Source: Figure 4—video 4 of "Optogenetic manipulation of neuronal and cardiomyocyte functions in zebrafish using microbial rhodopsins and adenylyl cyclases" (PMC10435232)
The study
The authors express light-sensitive microbial proteins in zebrafish larvae, in hindbrain neurons or in heart muscle cells, and test what brief light stimulation does to swimming or to the heartbeat.

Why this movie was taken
It is one of a set comparing channelrhodopsins in the heart. The larva, Tg(myl7:GAL4FF);Tg(UAS-hsp70l:GtACR1-EYFP, myl7:mCherry), 4 days old, expresses GtACR1, a light-gated anion channel fused to EYFP, in cardiomyocytes. It was embedded in agarose and left 20 min to recover from anaesthesia. The heart area (0.17 × 0.25 mm, covering the whole heart) was lit with 520 nm light for 100 ms at 0.5 mW/mm². A green circle marks the light pulse. The single greyscale view was recorded with an infrared camera (67 fps at capture), so brightness does not report EYFP or mCherry. The printed clock runs from −2 s to 5 s; in the paper's plots time is counted from the light stimulation. No scale bar; the heart is not labelled.

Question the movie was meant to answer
Do the movements of the heart change around the light pulse, and if so, how and when?

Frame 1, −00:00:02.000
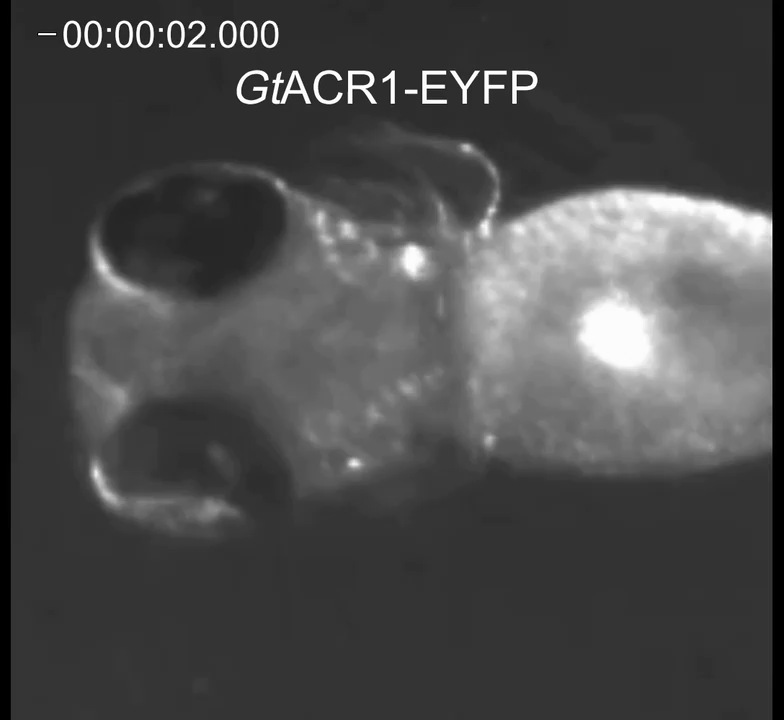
The heart of this 4-day-old larva drives the circulation with two chambers in series, an atrium and a ventricle, lying under the throat between the head and the yolk. In zebrafish, pacemaker cells in a ring where the sinus venosus meets the atrium start each beat (PMC8487553). The action potential spreads through the atrium, pauses at the atrioventricular canal, then crosses the ventricle, and calcium entry makes each chamber contract in turn. Slightly older larvae average about three beats a second (188 per minute at 5-7 days, PMC11413934).

Here the cardiomyocytes carry GtACR1, whose pore passes chloride when green light opens it. The extra conductance should pull the membrane toward the chloride equilibrium potential. In rabbit cardiomyocytes and isolated adult zebrafish hearts that pull depolarises resting cells (PMC6304430), but the outcome depends on internal chloride, which is unknown here. The pulse therefore tests whether a brief anion conductance disturbs the beat, and how fast rhythm returns.

At −2 s no light marker is present, so the channels should be closed and the heart under its own pacemaker. The heart shows as a faint translucent patch on the midline under the throat, directly in front of the full, light-scattering yolk; atrium and ventricle cannot be told apart. One still cannot show beating; wall motion in the coming frames must supply the baseline.

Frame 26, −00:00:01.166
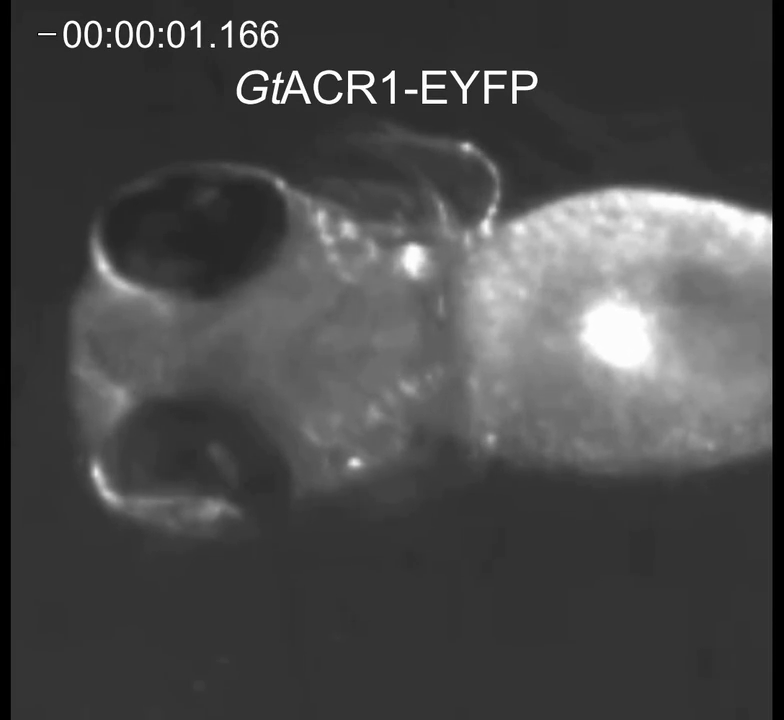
The heart is beating regularly under its own pacemaker, with GtACR1 presumably closed because no light marker has appeared. On the midline just in front of the yolk, its tailward wall brightens and shifts toward the yolk three times, at about −1.82, −1.57 and −1.30 s. Each outward shift is brief, followed by a quick retreat and a slower creep back, and other parts of the heart move up to about 0.1 s later. The eyes, pectoral fin and main yolk body hold still, so neither swimming nor whole-body drift produces the movement.

The beats come about 0.26 s apart, or 3.8 per second, somewhat faster than the three per second usual for larvae. At −1.166 s the heart is between beats. Staggered movement within one cycle would suit atrium and ventricle contracting in turn, but the walls are too blurred to name the chambers or to separate contraction from filling.

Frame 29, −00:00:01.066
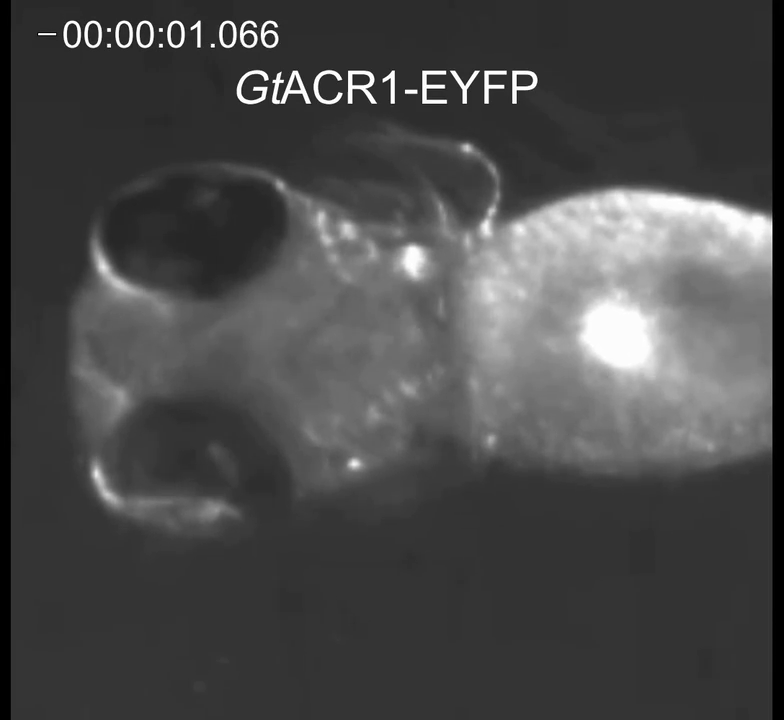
The heart is starting its next beat, with no light marker and GtACR1 presumably still closed. Over these 100 ms the tailward wall creeps toward the yolk and by −1.066 s has begun the brisk outward shift seen in each earlier beat. The last beat was at −1.30 s, so this one arrives on time for a cycle of about 0.26 s.

The chamber behind this wall may be filling, or it may be pushed as its neighbour contracts; the two chambers lie so close that movement alone does not say which. The regular timing still shows that pacemaker cells are reaching threshold at a steady rate before any anion conductance is switched on. The eyes and fin stay put.

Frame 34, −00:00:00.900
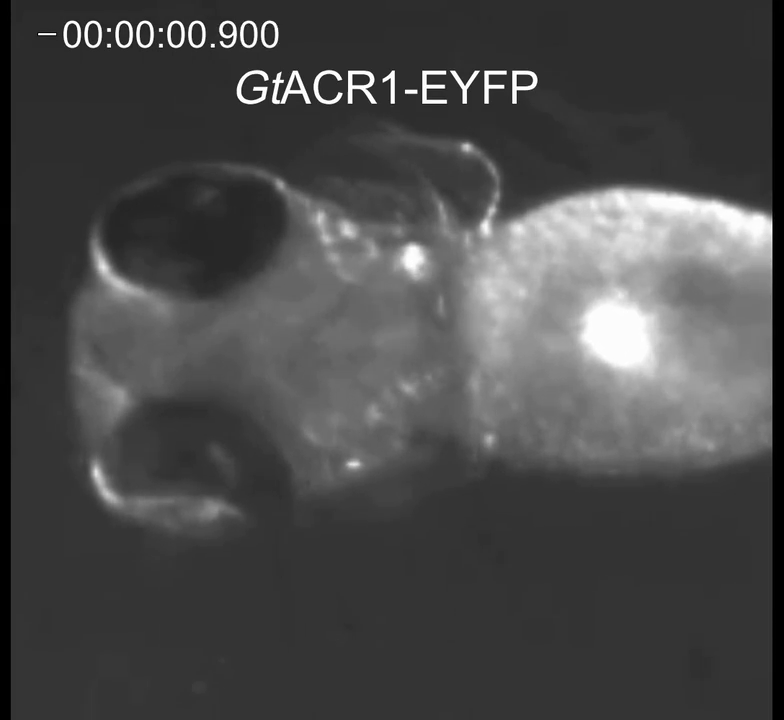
The heart completes a beat, with GtACR1 still presumably closed because no light marker has appeared. The tailward wall is brightest and closest to the yolk at about −1.04 s, pulls back within one or two frames, and by −0.900 s is slowly creeping toward the yolk again. A fast excursion followed by slower recovery is the shape of every beat so far.

The fast part lasts less than 0.1 s and the slow part about 0.15 s. That pattern would fit a quick contraction followed by refilling, although the same wall could instead be pushed out by its neighbour and then relax. The beat falls 0.26 s after the one before, so the pacemaker remains steady. The eyes and fin do not move.

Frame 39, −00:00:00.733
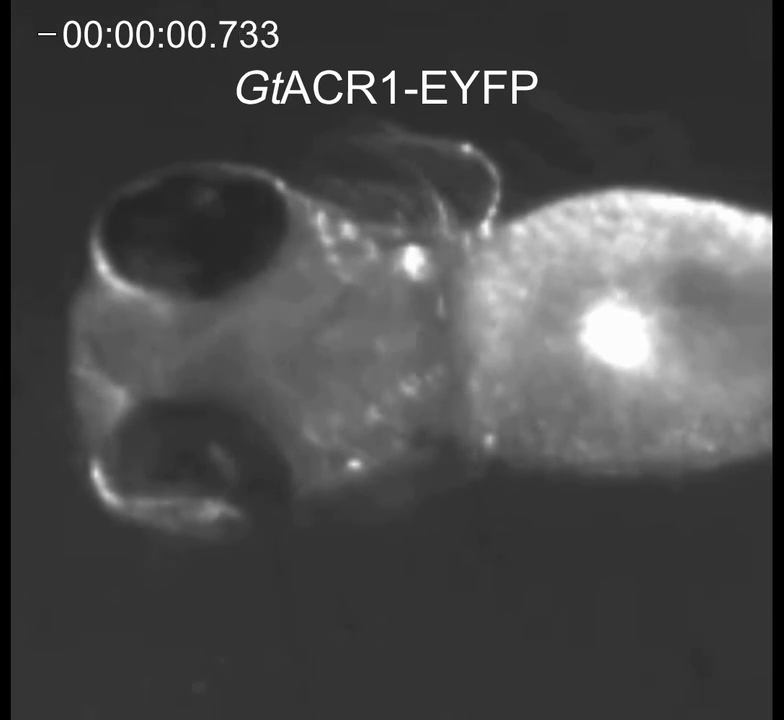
The heart delivers another beat on schedule, with no light marker and GtACR1 presumably closed. Its tailward wall moves slowly toward the yolk until about −0.83 s, shifts out and brightens at about −0.79 s, and by −0.733 s has pulled back again. The eyes, fin and main yolk body hold still.

This beat comes 0.25 s after the last. The near-constant interval means that pacemaker cells are recovering and reaching threshold at the same pace each time, and that the impulse is reaching the contracting muscle on every cycle. The baseline is therefore a regular heartbeat of nearly four per second.

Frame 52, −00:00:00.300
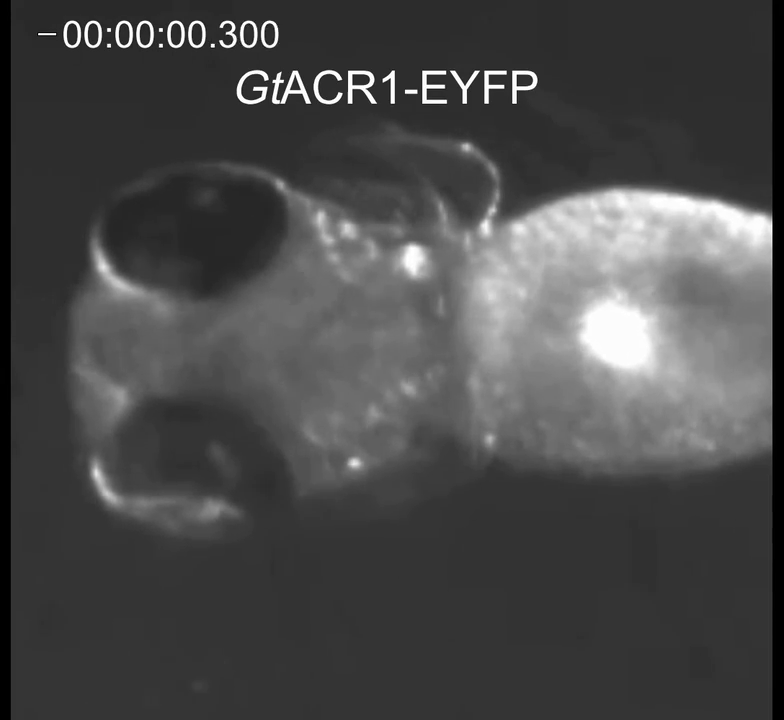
The heart beats once at about −0.52 s and is entering another beat at −0.300 s, with no light marker and GtACR1 presumably closed. After the −0.52 s beat the tailward wall pulls back, creeps toward the yolk, and by −0.300 s is brightening and moving outward again. The eyes, pectoral fin and main yolk body stay put.

These 433 ms span a little more than one and a half cycles of about 0.26 s. The pacemaker has kept its rhythm, and the impulse has reached the contracting muscle on each cycle. How far the wall brightens varies somewhat from beat to beat, but its timing hardly does.

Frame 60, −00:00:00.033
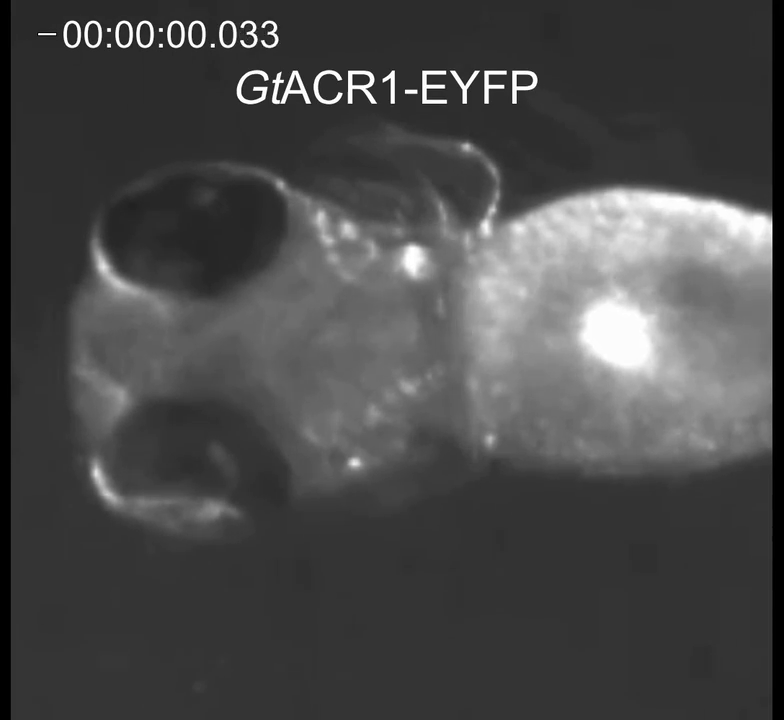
The heart completes its seventh beat since the movie began and then prepares for the next, with no light marker and GtACR1 presumably still closed. The tailward wall brightens and shifts toward the yolk at about −0.26 s, pulls back by −0.20 s, and has crept partway out again by about −0.07 s. The eyes and pectoral fin keep their positions.

The seven beats since −2 s are spaced 0.26 s apart, varying by only about 0.01 s, so the baseline is a steady 3.8 beats per second. The next beat is due almost exactly at clock zero. At −0.033 s the wall is a little less bright than at the same stage of the previous beat, but the difference is small. The baseline now gives a firm test: an effect of the pulse would appear as beats missing from, or shifted against, this schedule.

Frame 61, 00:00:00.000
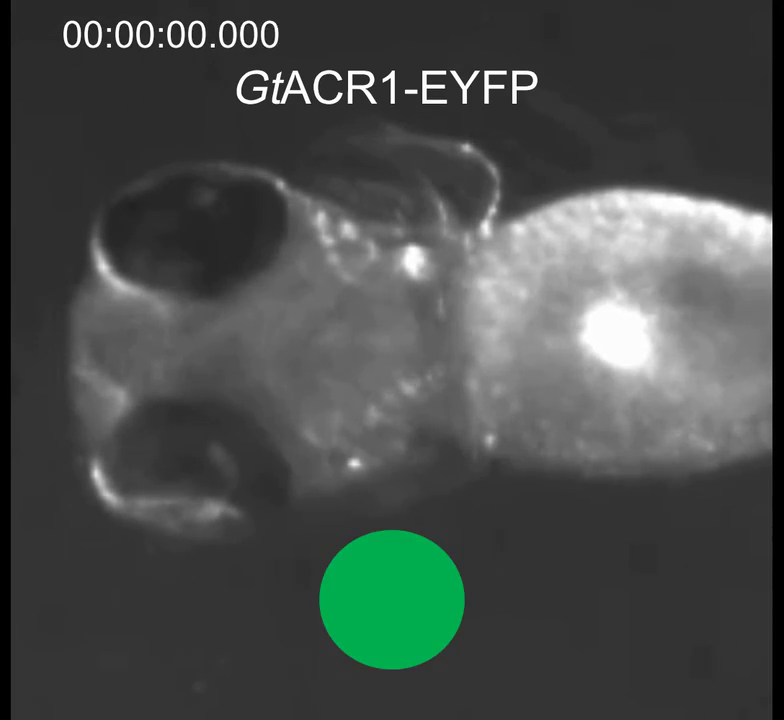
The light pulse begins here, so GtACR1 in the cardiomyocytes should now be opening and adding a chloride conductance across the heart, though the recording cannot show current or voltage. A beat was due at almost this moment, about 0.26 s after the last, and its full form does not appear. The tailward wall neither brightens nor bulges toward the yolk; it slips back slightly instead.

The beat has probably been blocked or cut short. In cultured rat cardiomyocytes, light on GtACRs during the upstroke truncates the action potential (PMC5024162), and a beat caught at its start could be stopped in the same way. The wall was already a little behind its usual course one frame earlier, so the order of light and change is uncertain by about one frame, and video compression could blur it further. One missing beat is not yet arrest. The eyes and fin stay still.

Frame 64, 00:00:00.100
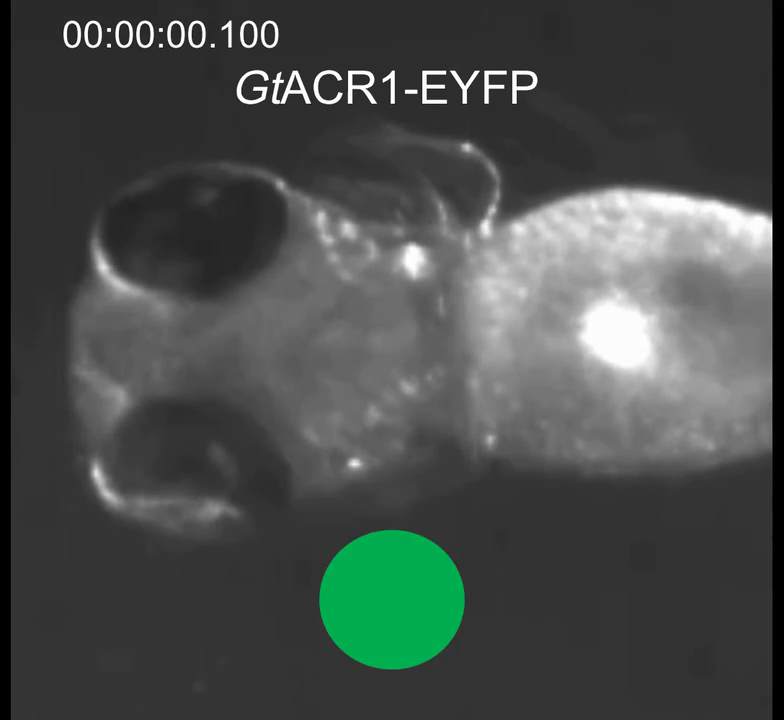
The heart settles and then falls still while the light is on. Slight motion continues in the first 30-70 ms, as the beat due at clock zero fails to develop, and by 100 ms the tailward wall holds its place without brightening or bulging toward the yolk. GtACR1 is presumably open throughout, so the chloride conductance may be holding the cardiomyocytes away from their normal firing cycle.

Short pulses on GtACR1 have triggered extra contractions in other zebrafish hearts (PMC6304430). No clear extra beat appears here; a small or weak one cannot be excluded in that first brief settling. The last full beat was at −0.26 s, so the pause is already longer than one normal cycle.

The eyes, fin and yolk stay put, so the larva has not begun to swim. The marker is still present as the nominal 100 ms pulse ends. In other cells part of the GtACR1 current decays slowly after light, so any inhibition could outlast the pulse.

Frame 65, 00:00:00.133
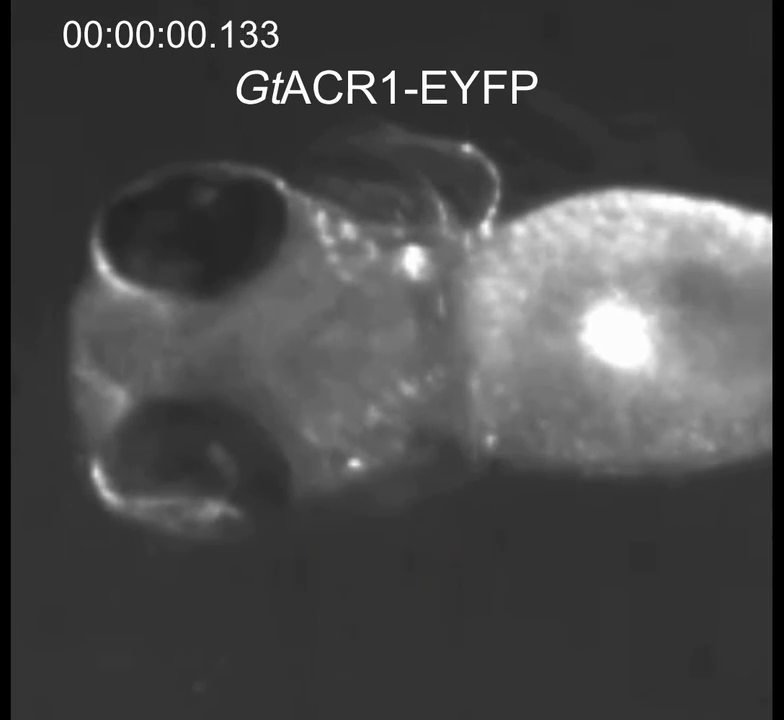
The light pulse has ended, and the heart is not moving. The marker is gone by 133 ms, and the tailward wall keeps the position it had at 100 ms. The eyes, fin and yolk are also still.

The last full beat was about 0.39 s ago. No gap between baseline beats exceeded about 0.28 s, so this is already more than a normal pause, with the beat due at zero missing.

GtACR1 is no longer being driven, so its chloride conductance should be falling, though channels that close slowly may still be holding the cardiomyocytes away from firing. Even after the channels close, the pacemaker cells would have to reach threshold again before a beat could spread.

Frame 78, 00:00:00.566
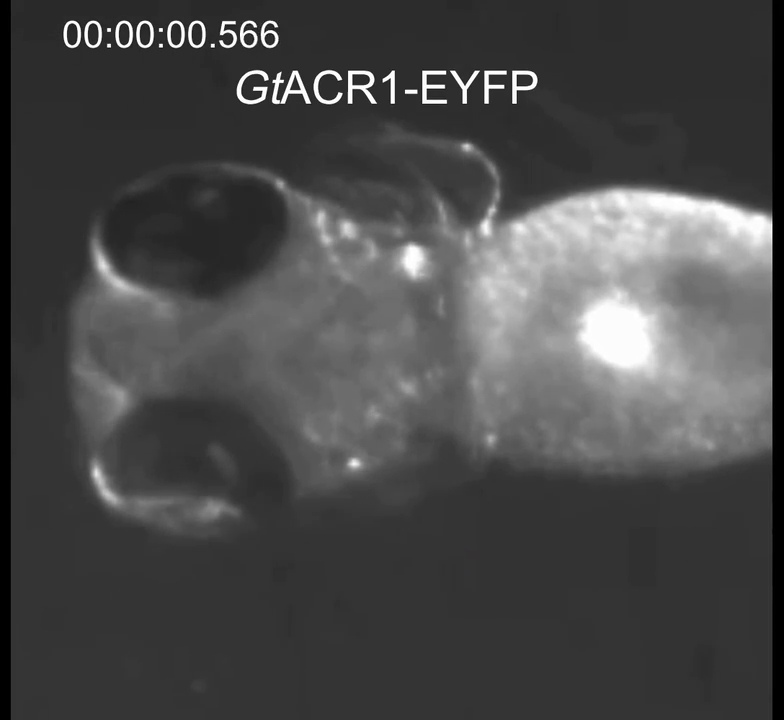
The heart has stopped beating, and the arrest now outlasts the light by more than 0.4 s. From 133 to 566 ms the tailward wall never makes the quick bright shift toward the yolk that marked every baseline beat. On the earlier schedule, beats were due near 0.00, 0.26 and 0.52 s, and all three are missing. The eyes and fin stay still.

The heart is not wholly frozen. Its part nearest one flank brightens slowly, without rhythm, which would fit a slack chamber gradually filling or muscle relaxing, though neither can be measured here.

Slowly closing GtACR1 channels may still be holding the membrane near the chloride equilibrium potential. In rabbit cardiomyocytes prolonged light on GtACR1 stops firing by depolarisation, to about −20 mV (PMC6304430), which would keep sodium and calcium channels inactivated. If internal chloride were low in these cells, the pacemaker would instead need time to climb back to threshold. The movie cannot separate these.

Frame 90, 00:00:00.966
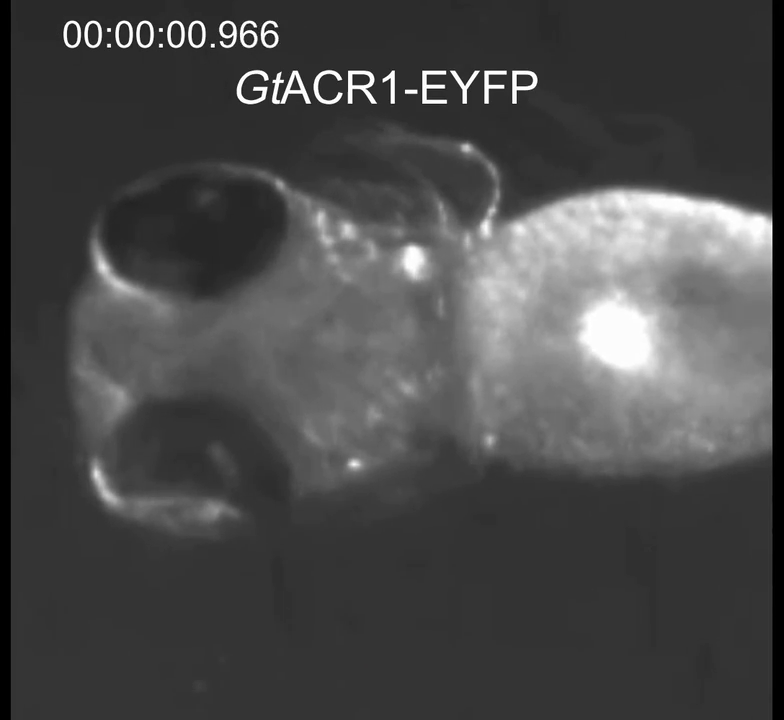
The heart remains arrested nearly 0.9 s after the light ended. From 566 to 966 ms no beat-like shift of the tailward wall occurs, and the beat due near 0.79 s is missing, the fourth in a row. The slow brightening of the flankward part of the heart persists, and the wall creeps very slightly away from the yolk; both lack the speed of a beat. The eyes, fin and yolk hold still.

In rabbit cardiomyocytes the slower part of GtACR1 closure has a time constant of roughly 0.17-0.27 s after prolonged light (PMC6304430). If closure is similar here, only a few per cent of the conductance should remain by now. That remnant, altered internal chloride, or pacemaker cells still returning to threshold could each sustain the last part of the pause, and stillness alone cannot show which.

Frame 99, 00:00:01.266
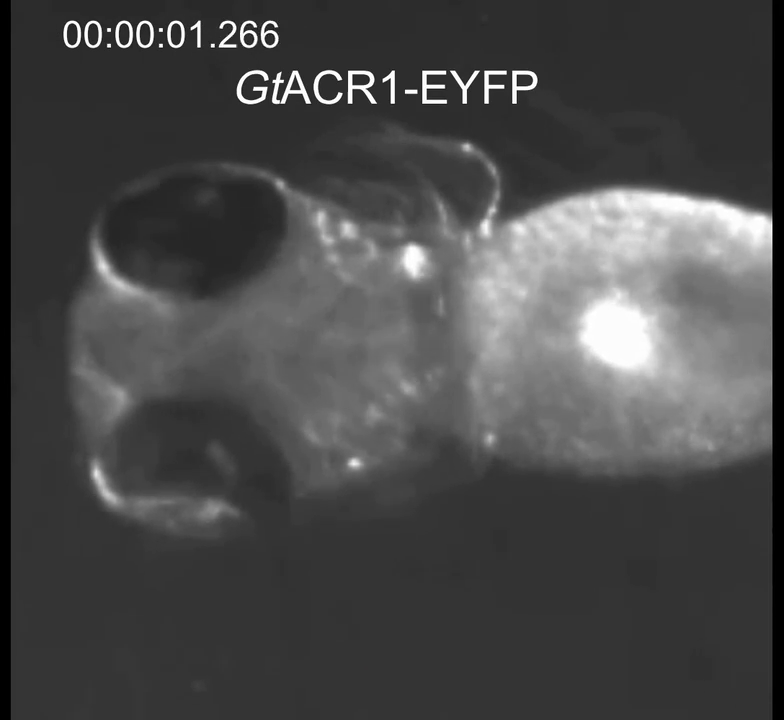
The heart restarts abruptly. It is still at 1.000 s, and by 1.033 s its tailward wall has jumped toward the yolk and brightened, in a full beat that peaks at about 1.05 s. That is some 0.9 s after the light ended and 1.3 s after the last full beat, equal to five baseline cycles with four beats missing. The eyes and fin hold still.

This first beat is strong: the wall brightens a little more than in any beat before the light. By 1.10 s it has pulled back, and through 1.266 s it continues to draw away from the yolk, further than in the baseline, while the flankward part of the heart swells and brightens. Such large excursions would suit a heart that filled more during the pause, or one whose muscle stored extra calcium while resting; both are guesses.

Enough GtACR1 must have closed for an impulse to start and reach the contracting muscle again. At 1.266 s, the heart is poised about one cycle after that beat.

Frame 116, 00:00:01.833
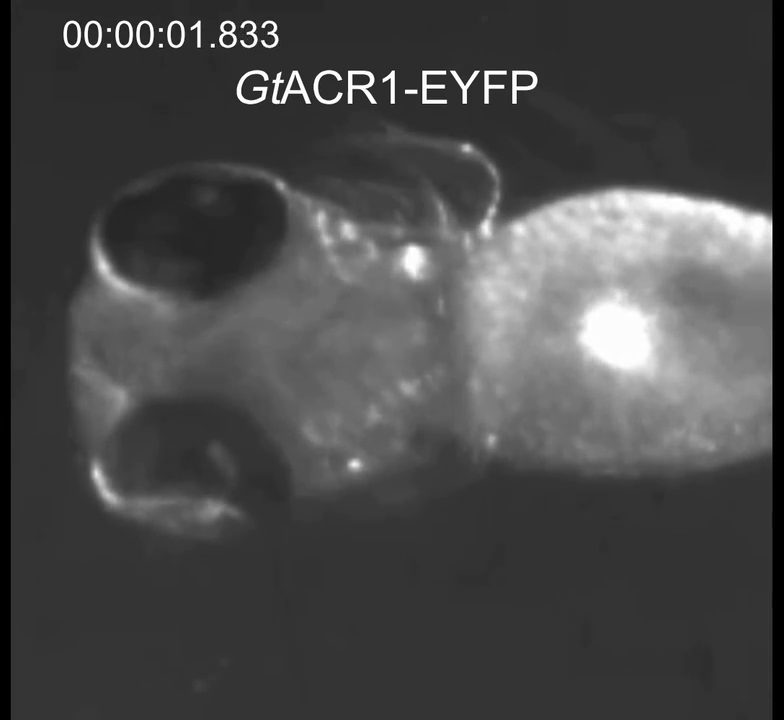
The heart is beating regularly again, at its old rate. After 1.266 s the tailward wall shifts toward the yolk and brightens at about 1.32 and 1.58 s, and is at the peak of a third such beat at 1.833 s. The intervals are about 0.26 s, the same as before the light, so no gradual speeding-up follows the first beat at 1.05 s. The eyes, pectoral fin and yolk body keep their places.

The beats remain larger than the baseline ones: the wall swings about one and a half times as far in the first of them and brightens more. Recovery of rate is therefore immediate, while the size of the movement is temporarily increased. A pacemaker still held back by leftover chloride conductance should have produced longer intervals, so little of that influence probably remains.

